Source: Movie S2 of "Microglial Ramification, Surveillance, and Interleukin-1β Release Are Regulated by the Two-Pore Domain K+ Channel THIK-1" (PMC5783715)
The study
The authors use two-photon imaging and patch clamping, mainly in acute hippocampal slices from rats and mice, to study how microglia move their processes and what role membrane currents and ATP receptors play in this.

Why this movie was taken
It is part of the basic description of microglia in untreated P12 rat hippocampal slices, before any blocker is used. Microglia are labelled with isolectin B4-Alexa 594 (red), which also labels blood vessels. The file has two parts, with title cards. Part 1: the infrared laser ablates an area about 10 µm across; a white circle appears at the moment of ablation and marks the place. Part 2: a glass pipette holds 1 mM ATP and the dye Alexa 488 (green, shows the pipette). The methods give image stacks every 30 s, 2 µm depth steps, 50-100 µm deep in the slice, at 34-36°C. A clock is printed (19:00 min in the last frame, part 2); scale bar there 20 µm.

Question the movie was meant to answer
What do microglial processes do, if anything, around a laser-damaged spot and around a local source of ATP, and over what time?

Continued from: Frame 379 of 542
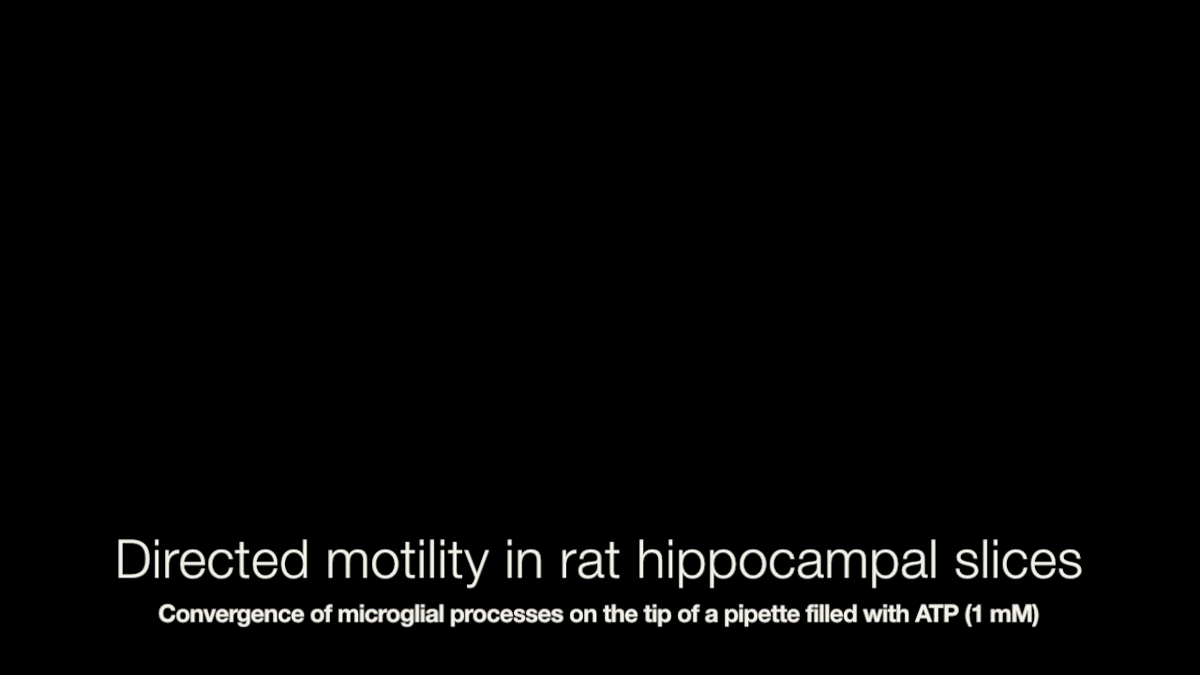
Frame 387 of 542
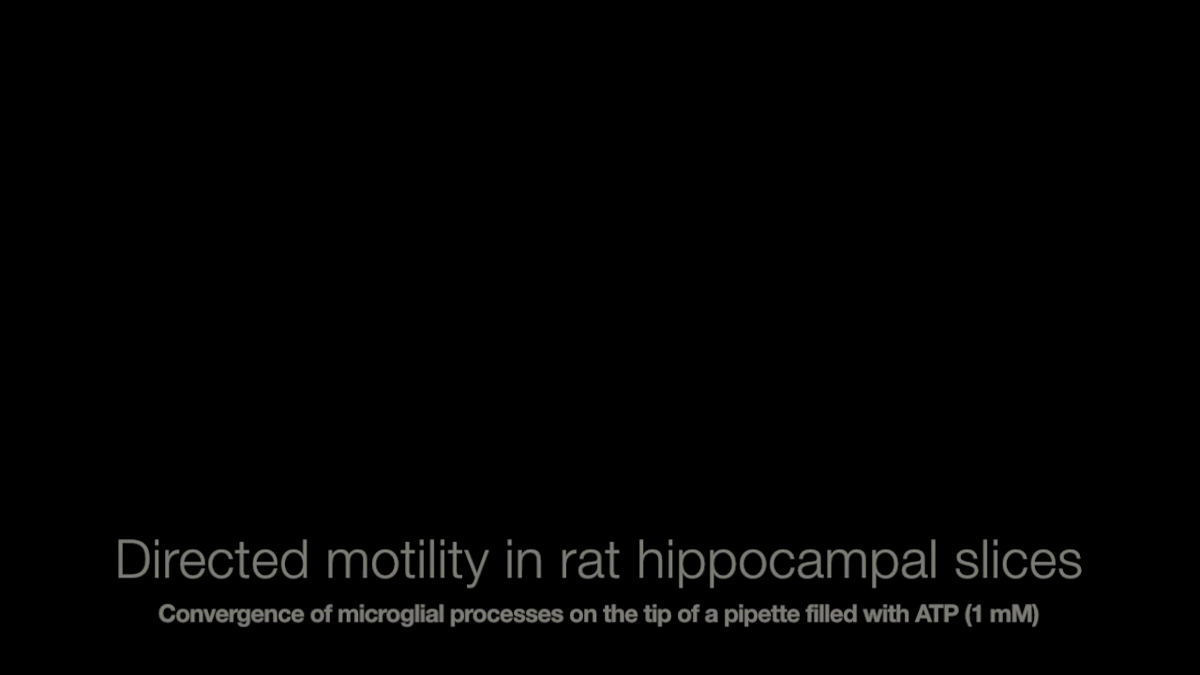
The microglia are still out of view: the title card is only fading, with no cell, vessel or pipette behind it, so this interval says nothing about their response to ATP.

Concentration will matter when the slice appears. In other work P2Y12 responds to ADP, and less strongly to ATP, at micromolar levels or below, so 1 mM in the pipette is far more than the receptor needs. Dilution and ectoenzymes should lower it steeply outside the opening, but receptors very close to the tip could be saturated. Processes there might then lose their sense of direction and stop short of the opening, while those farther out could still read a gradient. High ATP can also open P2X channels, which let in cations and may affect the cells differently. Whether tips reach the opening or halt around it will therefore be informative.

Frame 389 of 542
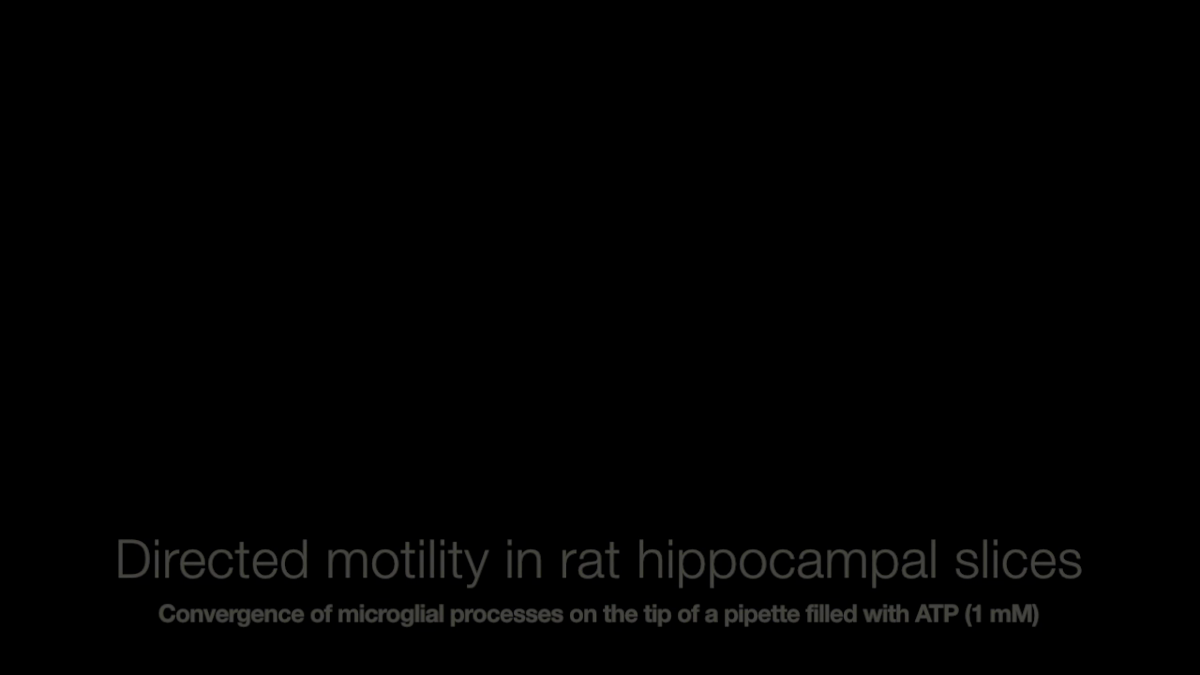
The microglia remain out of view: the title card only dims further, with no cell, vessel or pipette behind it even when brightened, so this interval says nothing about their response to ATP.

The starting state will need care when the slice appears. A laser lesion has a sharp onset, but a pipette may leak ATP as soon as it enters the tissue, so if it is already in place, the first stack may show cells that have begun to respond rather than a true resting baseline. ATP also does more than steer actin. In other work, P2Y12 activation evokes an outward potassium current that hyperpolarises microglia. The lectin shows only where the membrane is, so this movie can show whether processes converge, but not whether that current accompanies or helps drive their growth.

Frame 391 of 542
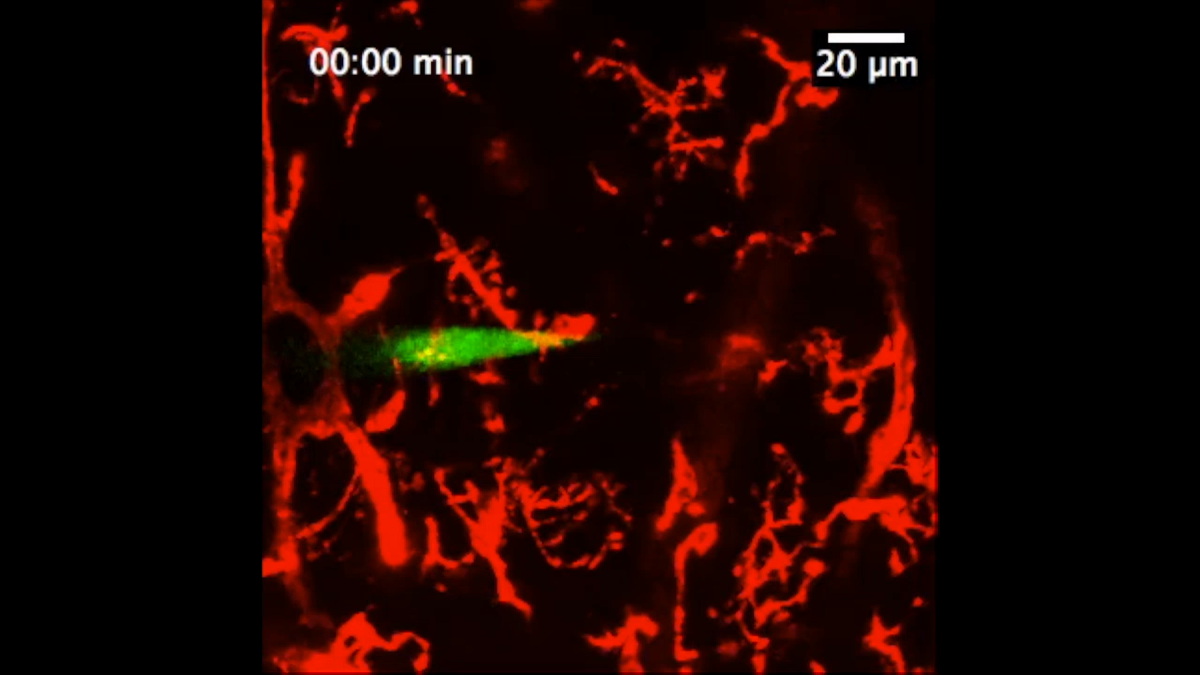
The microglia surrounding the pipette are still ramified and share no common target at 00:00. Several arbors lie roughly 50-75 µm from the tip, above, below and to the far side, and the tissue just ahead of the opening holds almost no labelled process. That gap will make any convergence easy to see.

The exception is a cell lying against the pipette: a compact labelled body, probably its soma or a swollen process, sits at the tip, and a branch bearing many short, bulb-ended projections runs back from it. The lower cell also carries a fan of fine, curved processes on the side toward the tip. Either could be an early response to leaked ATP or to insertion, or simply the resting arrangement, since no stack precedes the pipette.

Alexa 488 stays within the pipette without a visible halo, so any leak is probably diluted quickly. The broad branched tube around the shaft and another on the far side are probably vessels, useful as landmarks.

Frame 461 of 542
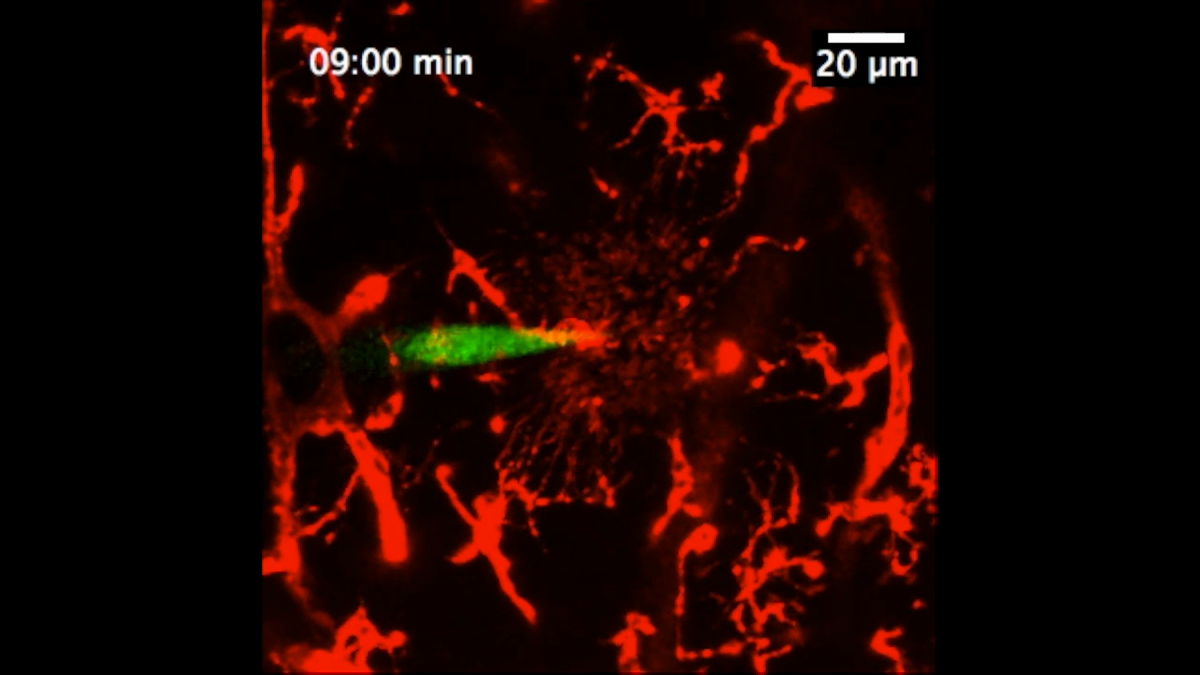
Microglia on several sides of the pipette converge on its opening, so a local ATP source appears able to recruit processes without a laser lesion, though no ATP-free pipette is shown to exclude insertion damage. Fine tips emerge from the cells above, below and beside the pipette within 1-2 min, enter the empty tissue by 4 min, begin to reach the opening at about 5-6 min and form a loose cloud around it by 7-9 min. The early fronts advance roughly 3-5 µm/min, faster than the early front at the lesion and closer to its final speed. A stronger, sustained gradient is one possible reason, but this is a single pair of slices; in mouse slices the same comparison, with ADP in the pipette, went the other way, lesions converging sooner (PMC6916289). Tips fill in close to the opening, giving little sign of receptor saturation halting them, and gather there more than along the shaft.

The lower cell replaces its curved fan with thin, nearly parallel shafts aimed at the opening, while its soma stays put. Its outer loop disappears meanwhile, and the branch beside the pipette loses side projections, suggesting that membrane and actin are redistributed into the directed outgrowth. A labelled body beyond the opening becomes compact and round by 7 min; cell rounding or a depth shift could explain it.

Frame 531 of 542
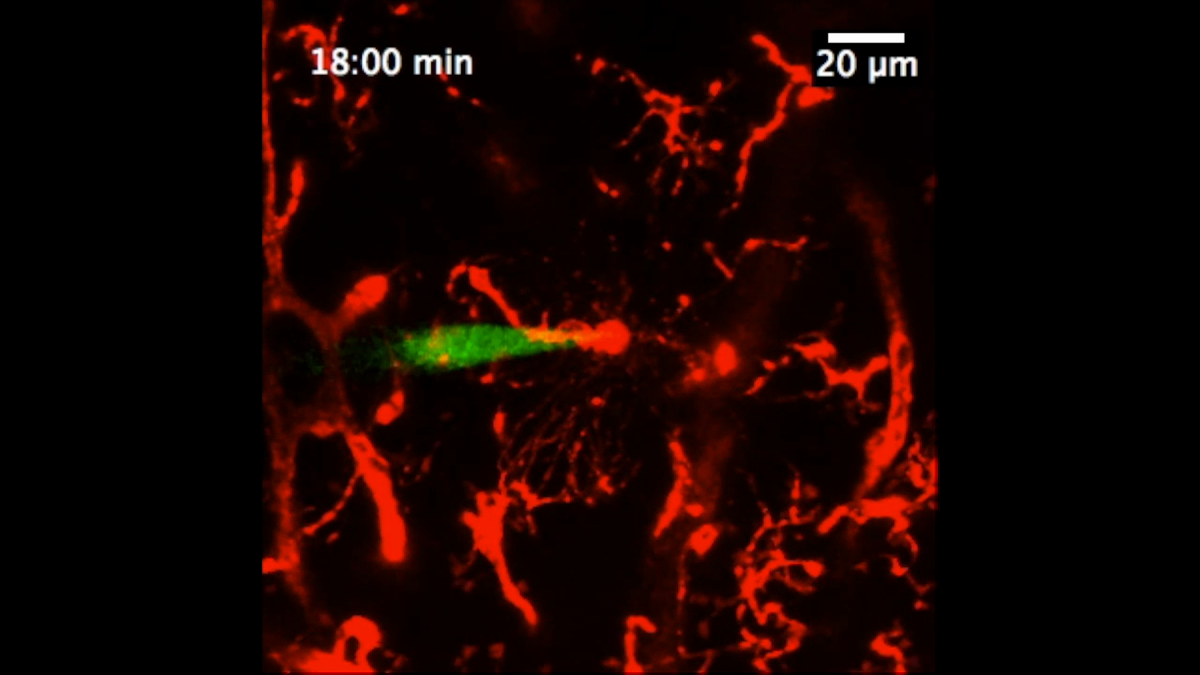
The microglia finish converging by packing their process tips onto the pipette opening. The loose cloud of tips, still reaching about 25-30 µm from the opening at 9 min, draws inward to roughly 10-15 µm by 12 min. By about 14 min it has condensed into a ball 9-10 µm across, which then holds its size to 18 min. Tips pressing right up to the source argue further against receptor saturation halting them, and the plateau resembles the one at the lesion.

As the tips gather, the tissue behind them clears. The lower cell keeps thin shafts aimed at the opening but steadily withdraws a branch on its outer side, whose tip goes from about 21 to 9 µm from the soma centre between 9 and 18 min, probably recycling membrane and actin. The upper cell's long, fine shafts fade, leaving short, bulb-tipped projections toward the source; these may be retracting processes, or shafts now too thin to resolve. Somata and vessels stay in place, so this is process rearrangement rather than cell migration.

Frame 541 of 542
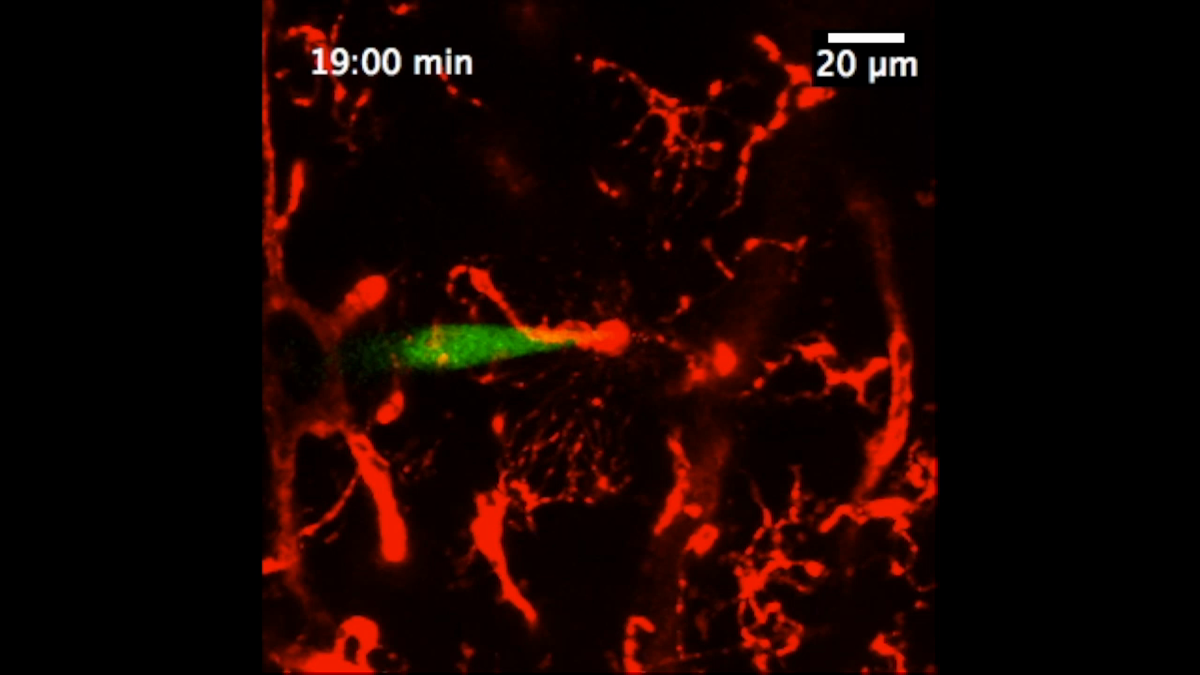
The microglia hold their process tips at the ATP source through the last minute. The ball at the pipette opening stays about 9-10 µm across, extending the plateau seen since about 14 min, so any continued arrival of tips is probably balanced by withdrawal or compaction. The lower cell's shafts still point at the opening but look more beaded and broken, and its body loses fine side projections. This may be membrane draining from thinning shafts, although thin processes slipping between focal planes would look similar. A ramified cell farther from the source, on the lower far side, reshapes its slender branches, so the slice still supports local motility.

Somata and vessels remain in place to the end. Both tests thus produce stable, process-only convergence within about 15 min. The resemblance supports ATP as one lesion signal, but this movie identifies neither the receptor nor any role for membrane currents.

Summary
Microglia survey brain tissue with branched, motile processes and can redirect them toward a local signal without moving the cell body. For nine minutes before ablation, processes extended and retracted without a shared target. By 1-2 min after it, fine projections appeared on neighbouring cells, while a process already close to the mark broke up. The projections formed a loose ring by 5 min, closed inward at about 1.5 and later about 3 µm/min, and reached the lesion edge by about 12 min. They packed into a mass about 15 µm across by 14 min; its core filled by 15-17 min, and it held to 20 min.

Around the ATP pipette, tips emerged within 1-2 min, advanced at roughly 3-5 µm/min, first reached the opening at 5-6 min and condensed into a ball 9-10 µm across by about 14 min, which held to 19 min. Somata and vessels stayed in place sideways, with a slow depth shift in the lesion recording. In other work P2Y12 and actin assembly are both needed for such responses (PMC7769883), with continued ATP release probably sustaining guidance; the lectin shows only where membrane accumulates.

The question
Processes from several microglia converge on both targets, beginning within minutes and reaching a plateau by about 14-15 min. The movie answers this clearly as a description. Frame 121 shows the undirected arbors before ablation, 193 the incomplete ring, 263 the packed mass and 267 its persistence. Frame 391 shows nearly empty tissue ahead of the pipette, 461 the approach, 531 the condensed ball and 541 its persistence.

The cause is only partly answered. ATP appears able to recruit processes, but no ATP-free pipette excludes insertion damage, no stack precedes the pipette, and each test is one example, so the difference in speed may not be general. The receptor and membrane currents are not tested here. In a companion movie of the study, with PSB-0739 (a P2Y12 blocker), processes fail to gather at the target over 17 min. That points to P2Y12, but insertion-released ATP would act through the same receptor.

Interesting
1. Baseline processes often end in bulbs, whereas responding cells send out many fine shafts, and the existing process nearest the lesion breaks up instead of turning. Surveillance and directed outgrowth may use different actin structures. The contrast is fairly clear, its mechanism a guess. Imaging an actin reporter in microglia, with formin or Arp2/3 inhibitors, would test it.

2. Some branches facing away thin or withdraw as directed processes grow, notably on the lower cell near the pipette, where one branch tip retreats from about 21 to 9 µm from the soma centre in nine minutes. Membrane and cytoskeleton may be limited and reallocated. Confidence is moderate to low because depth shifts could mimic loss, and some lesion-side simplification preceded ablation. Measuring whole-cell volume in sparsely labelled cells would test it.

3. Both tip masses stop compacting and persist. Tips may be held by contact with one another, or by continuing ATP. The plateau is clear, its cause unknown. Adding apyrase or withdrawing the pipette after 15 min would separate these: loss of the mass would favour continuing ATP, persistence contact.

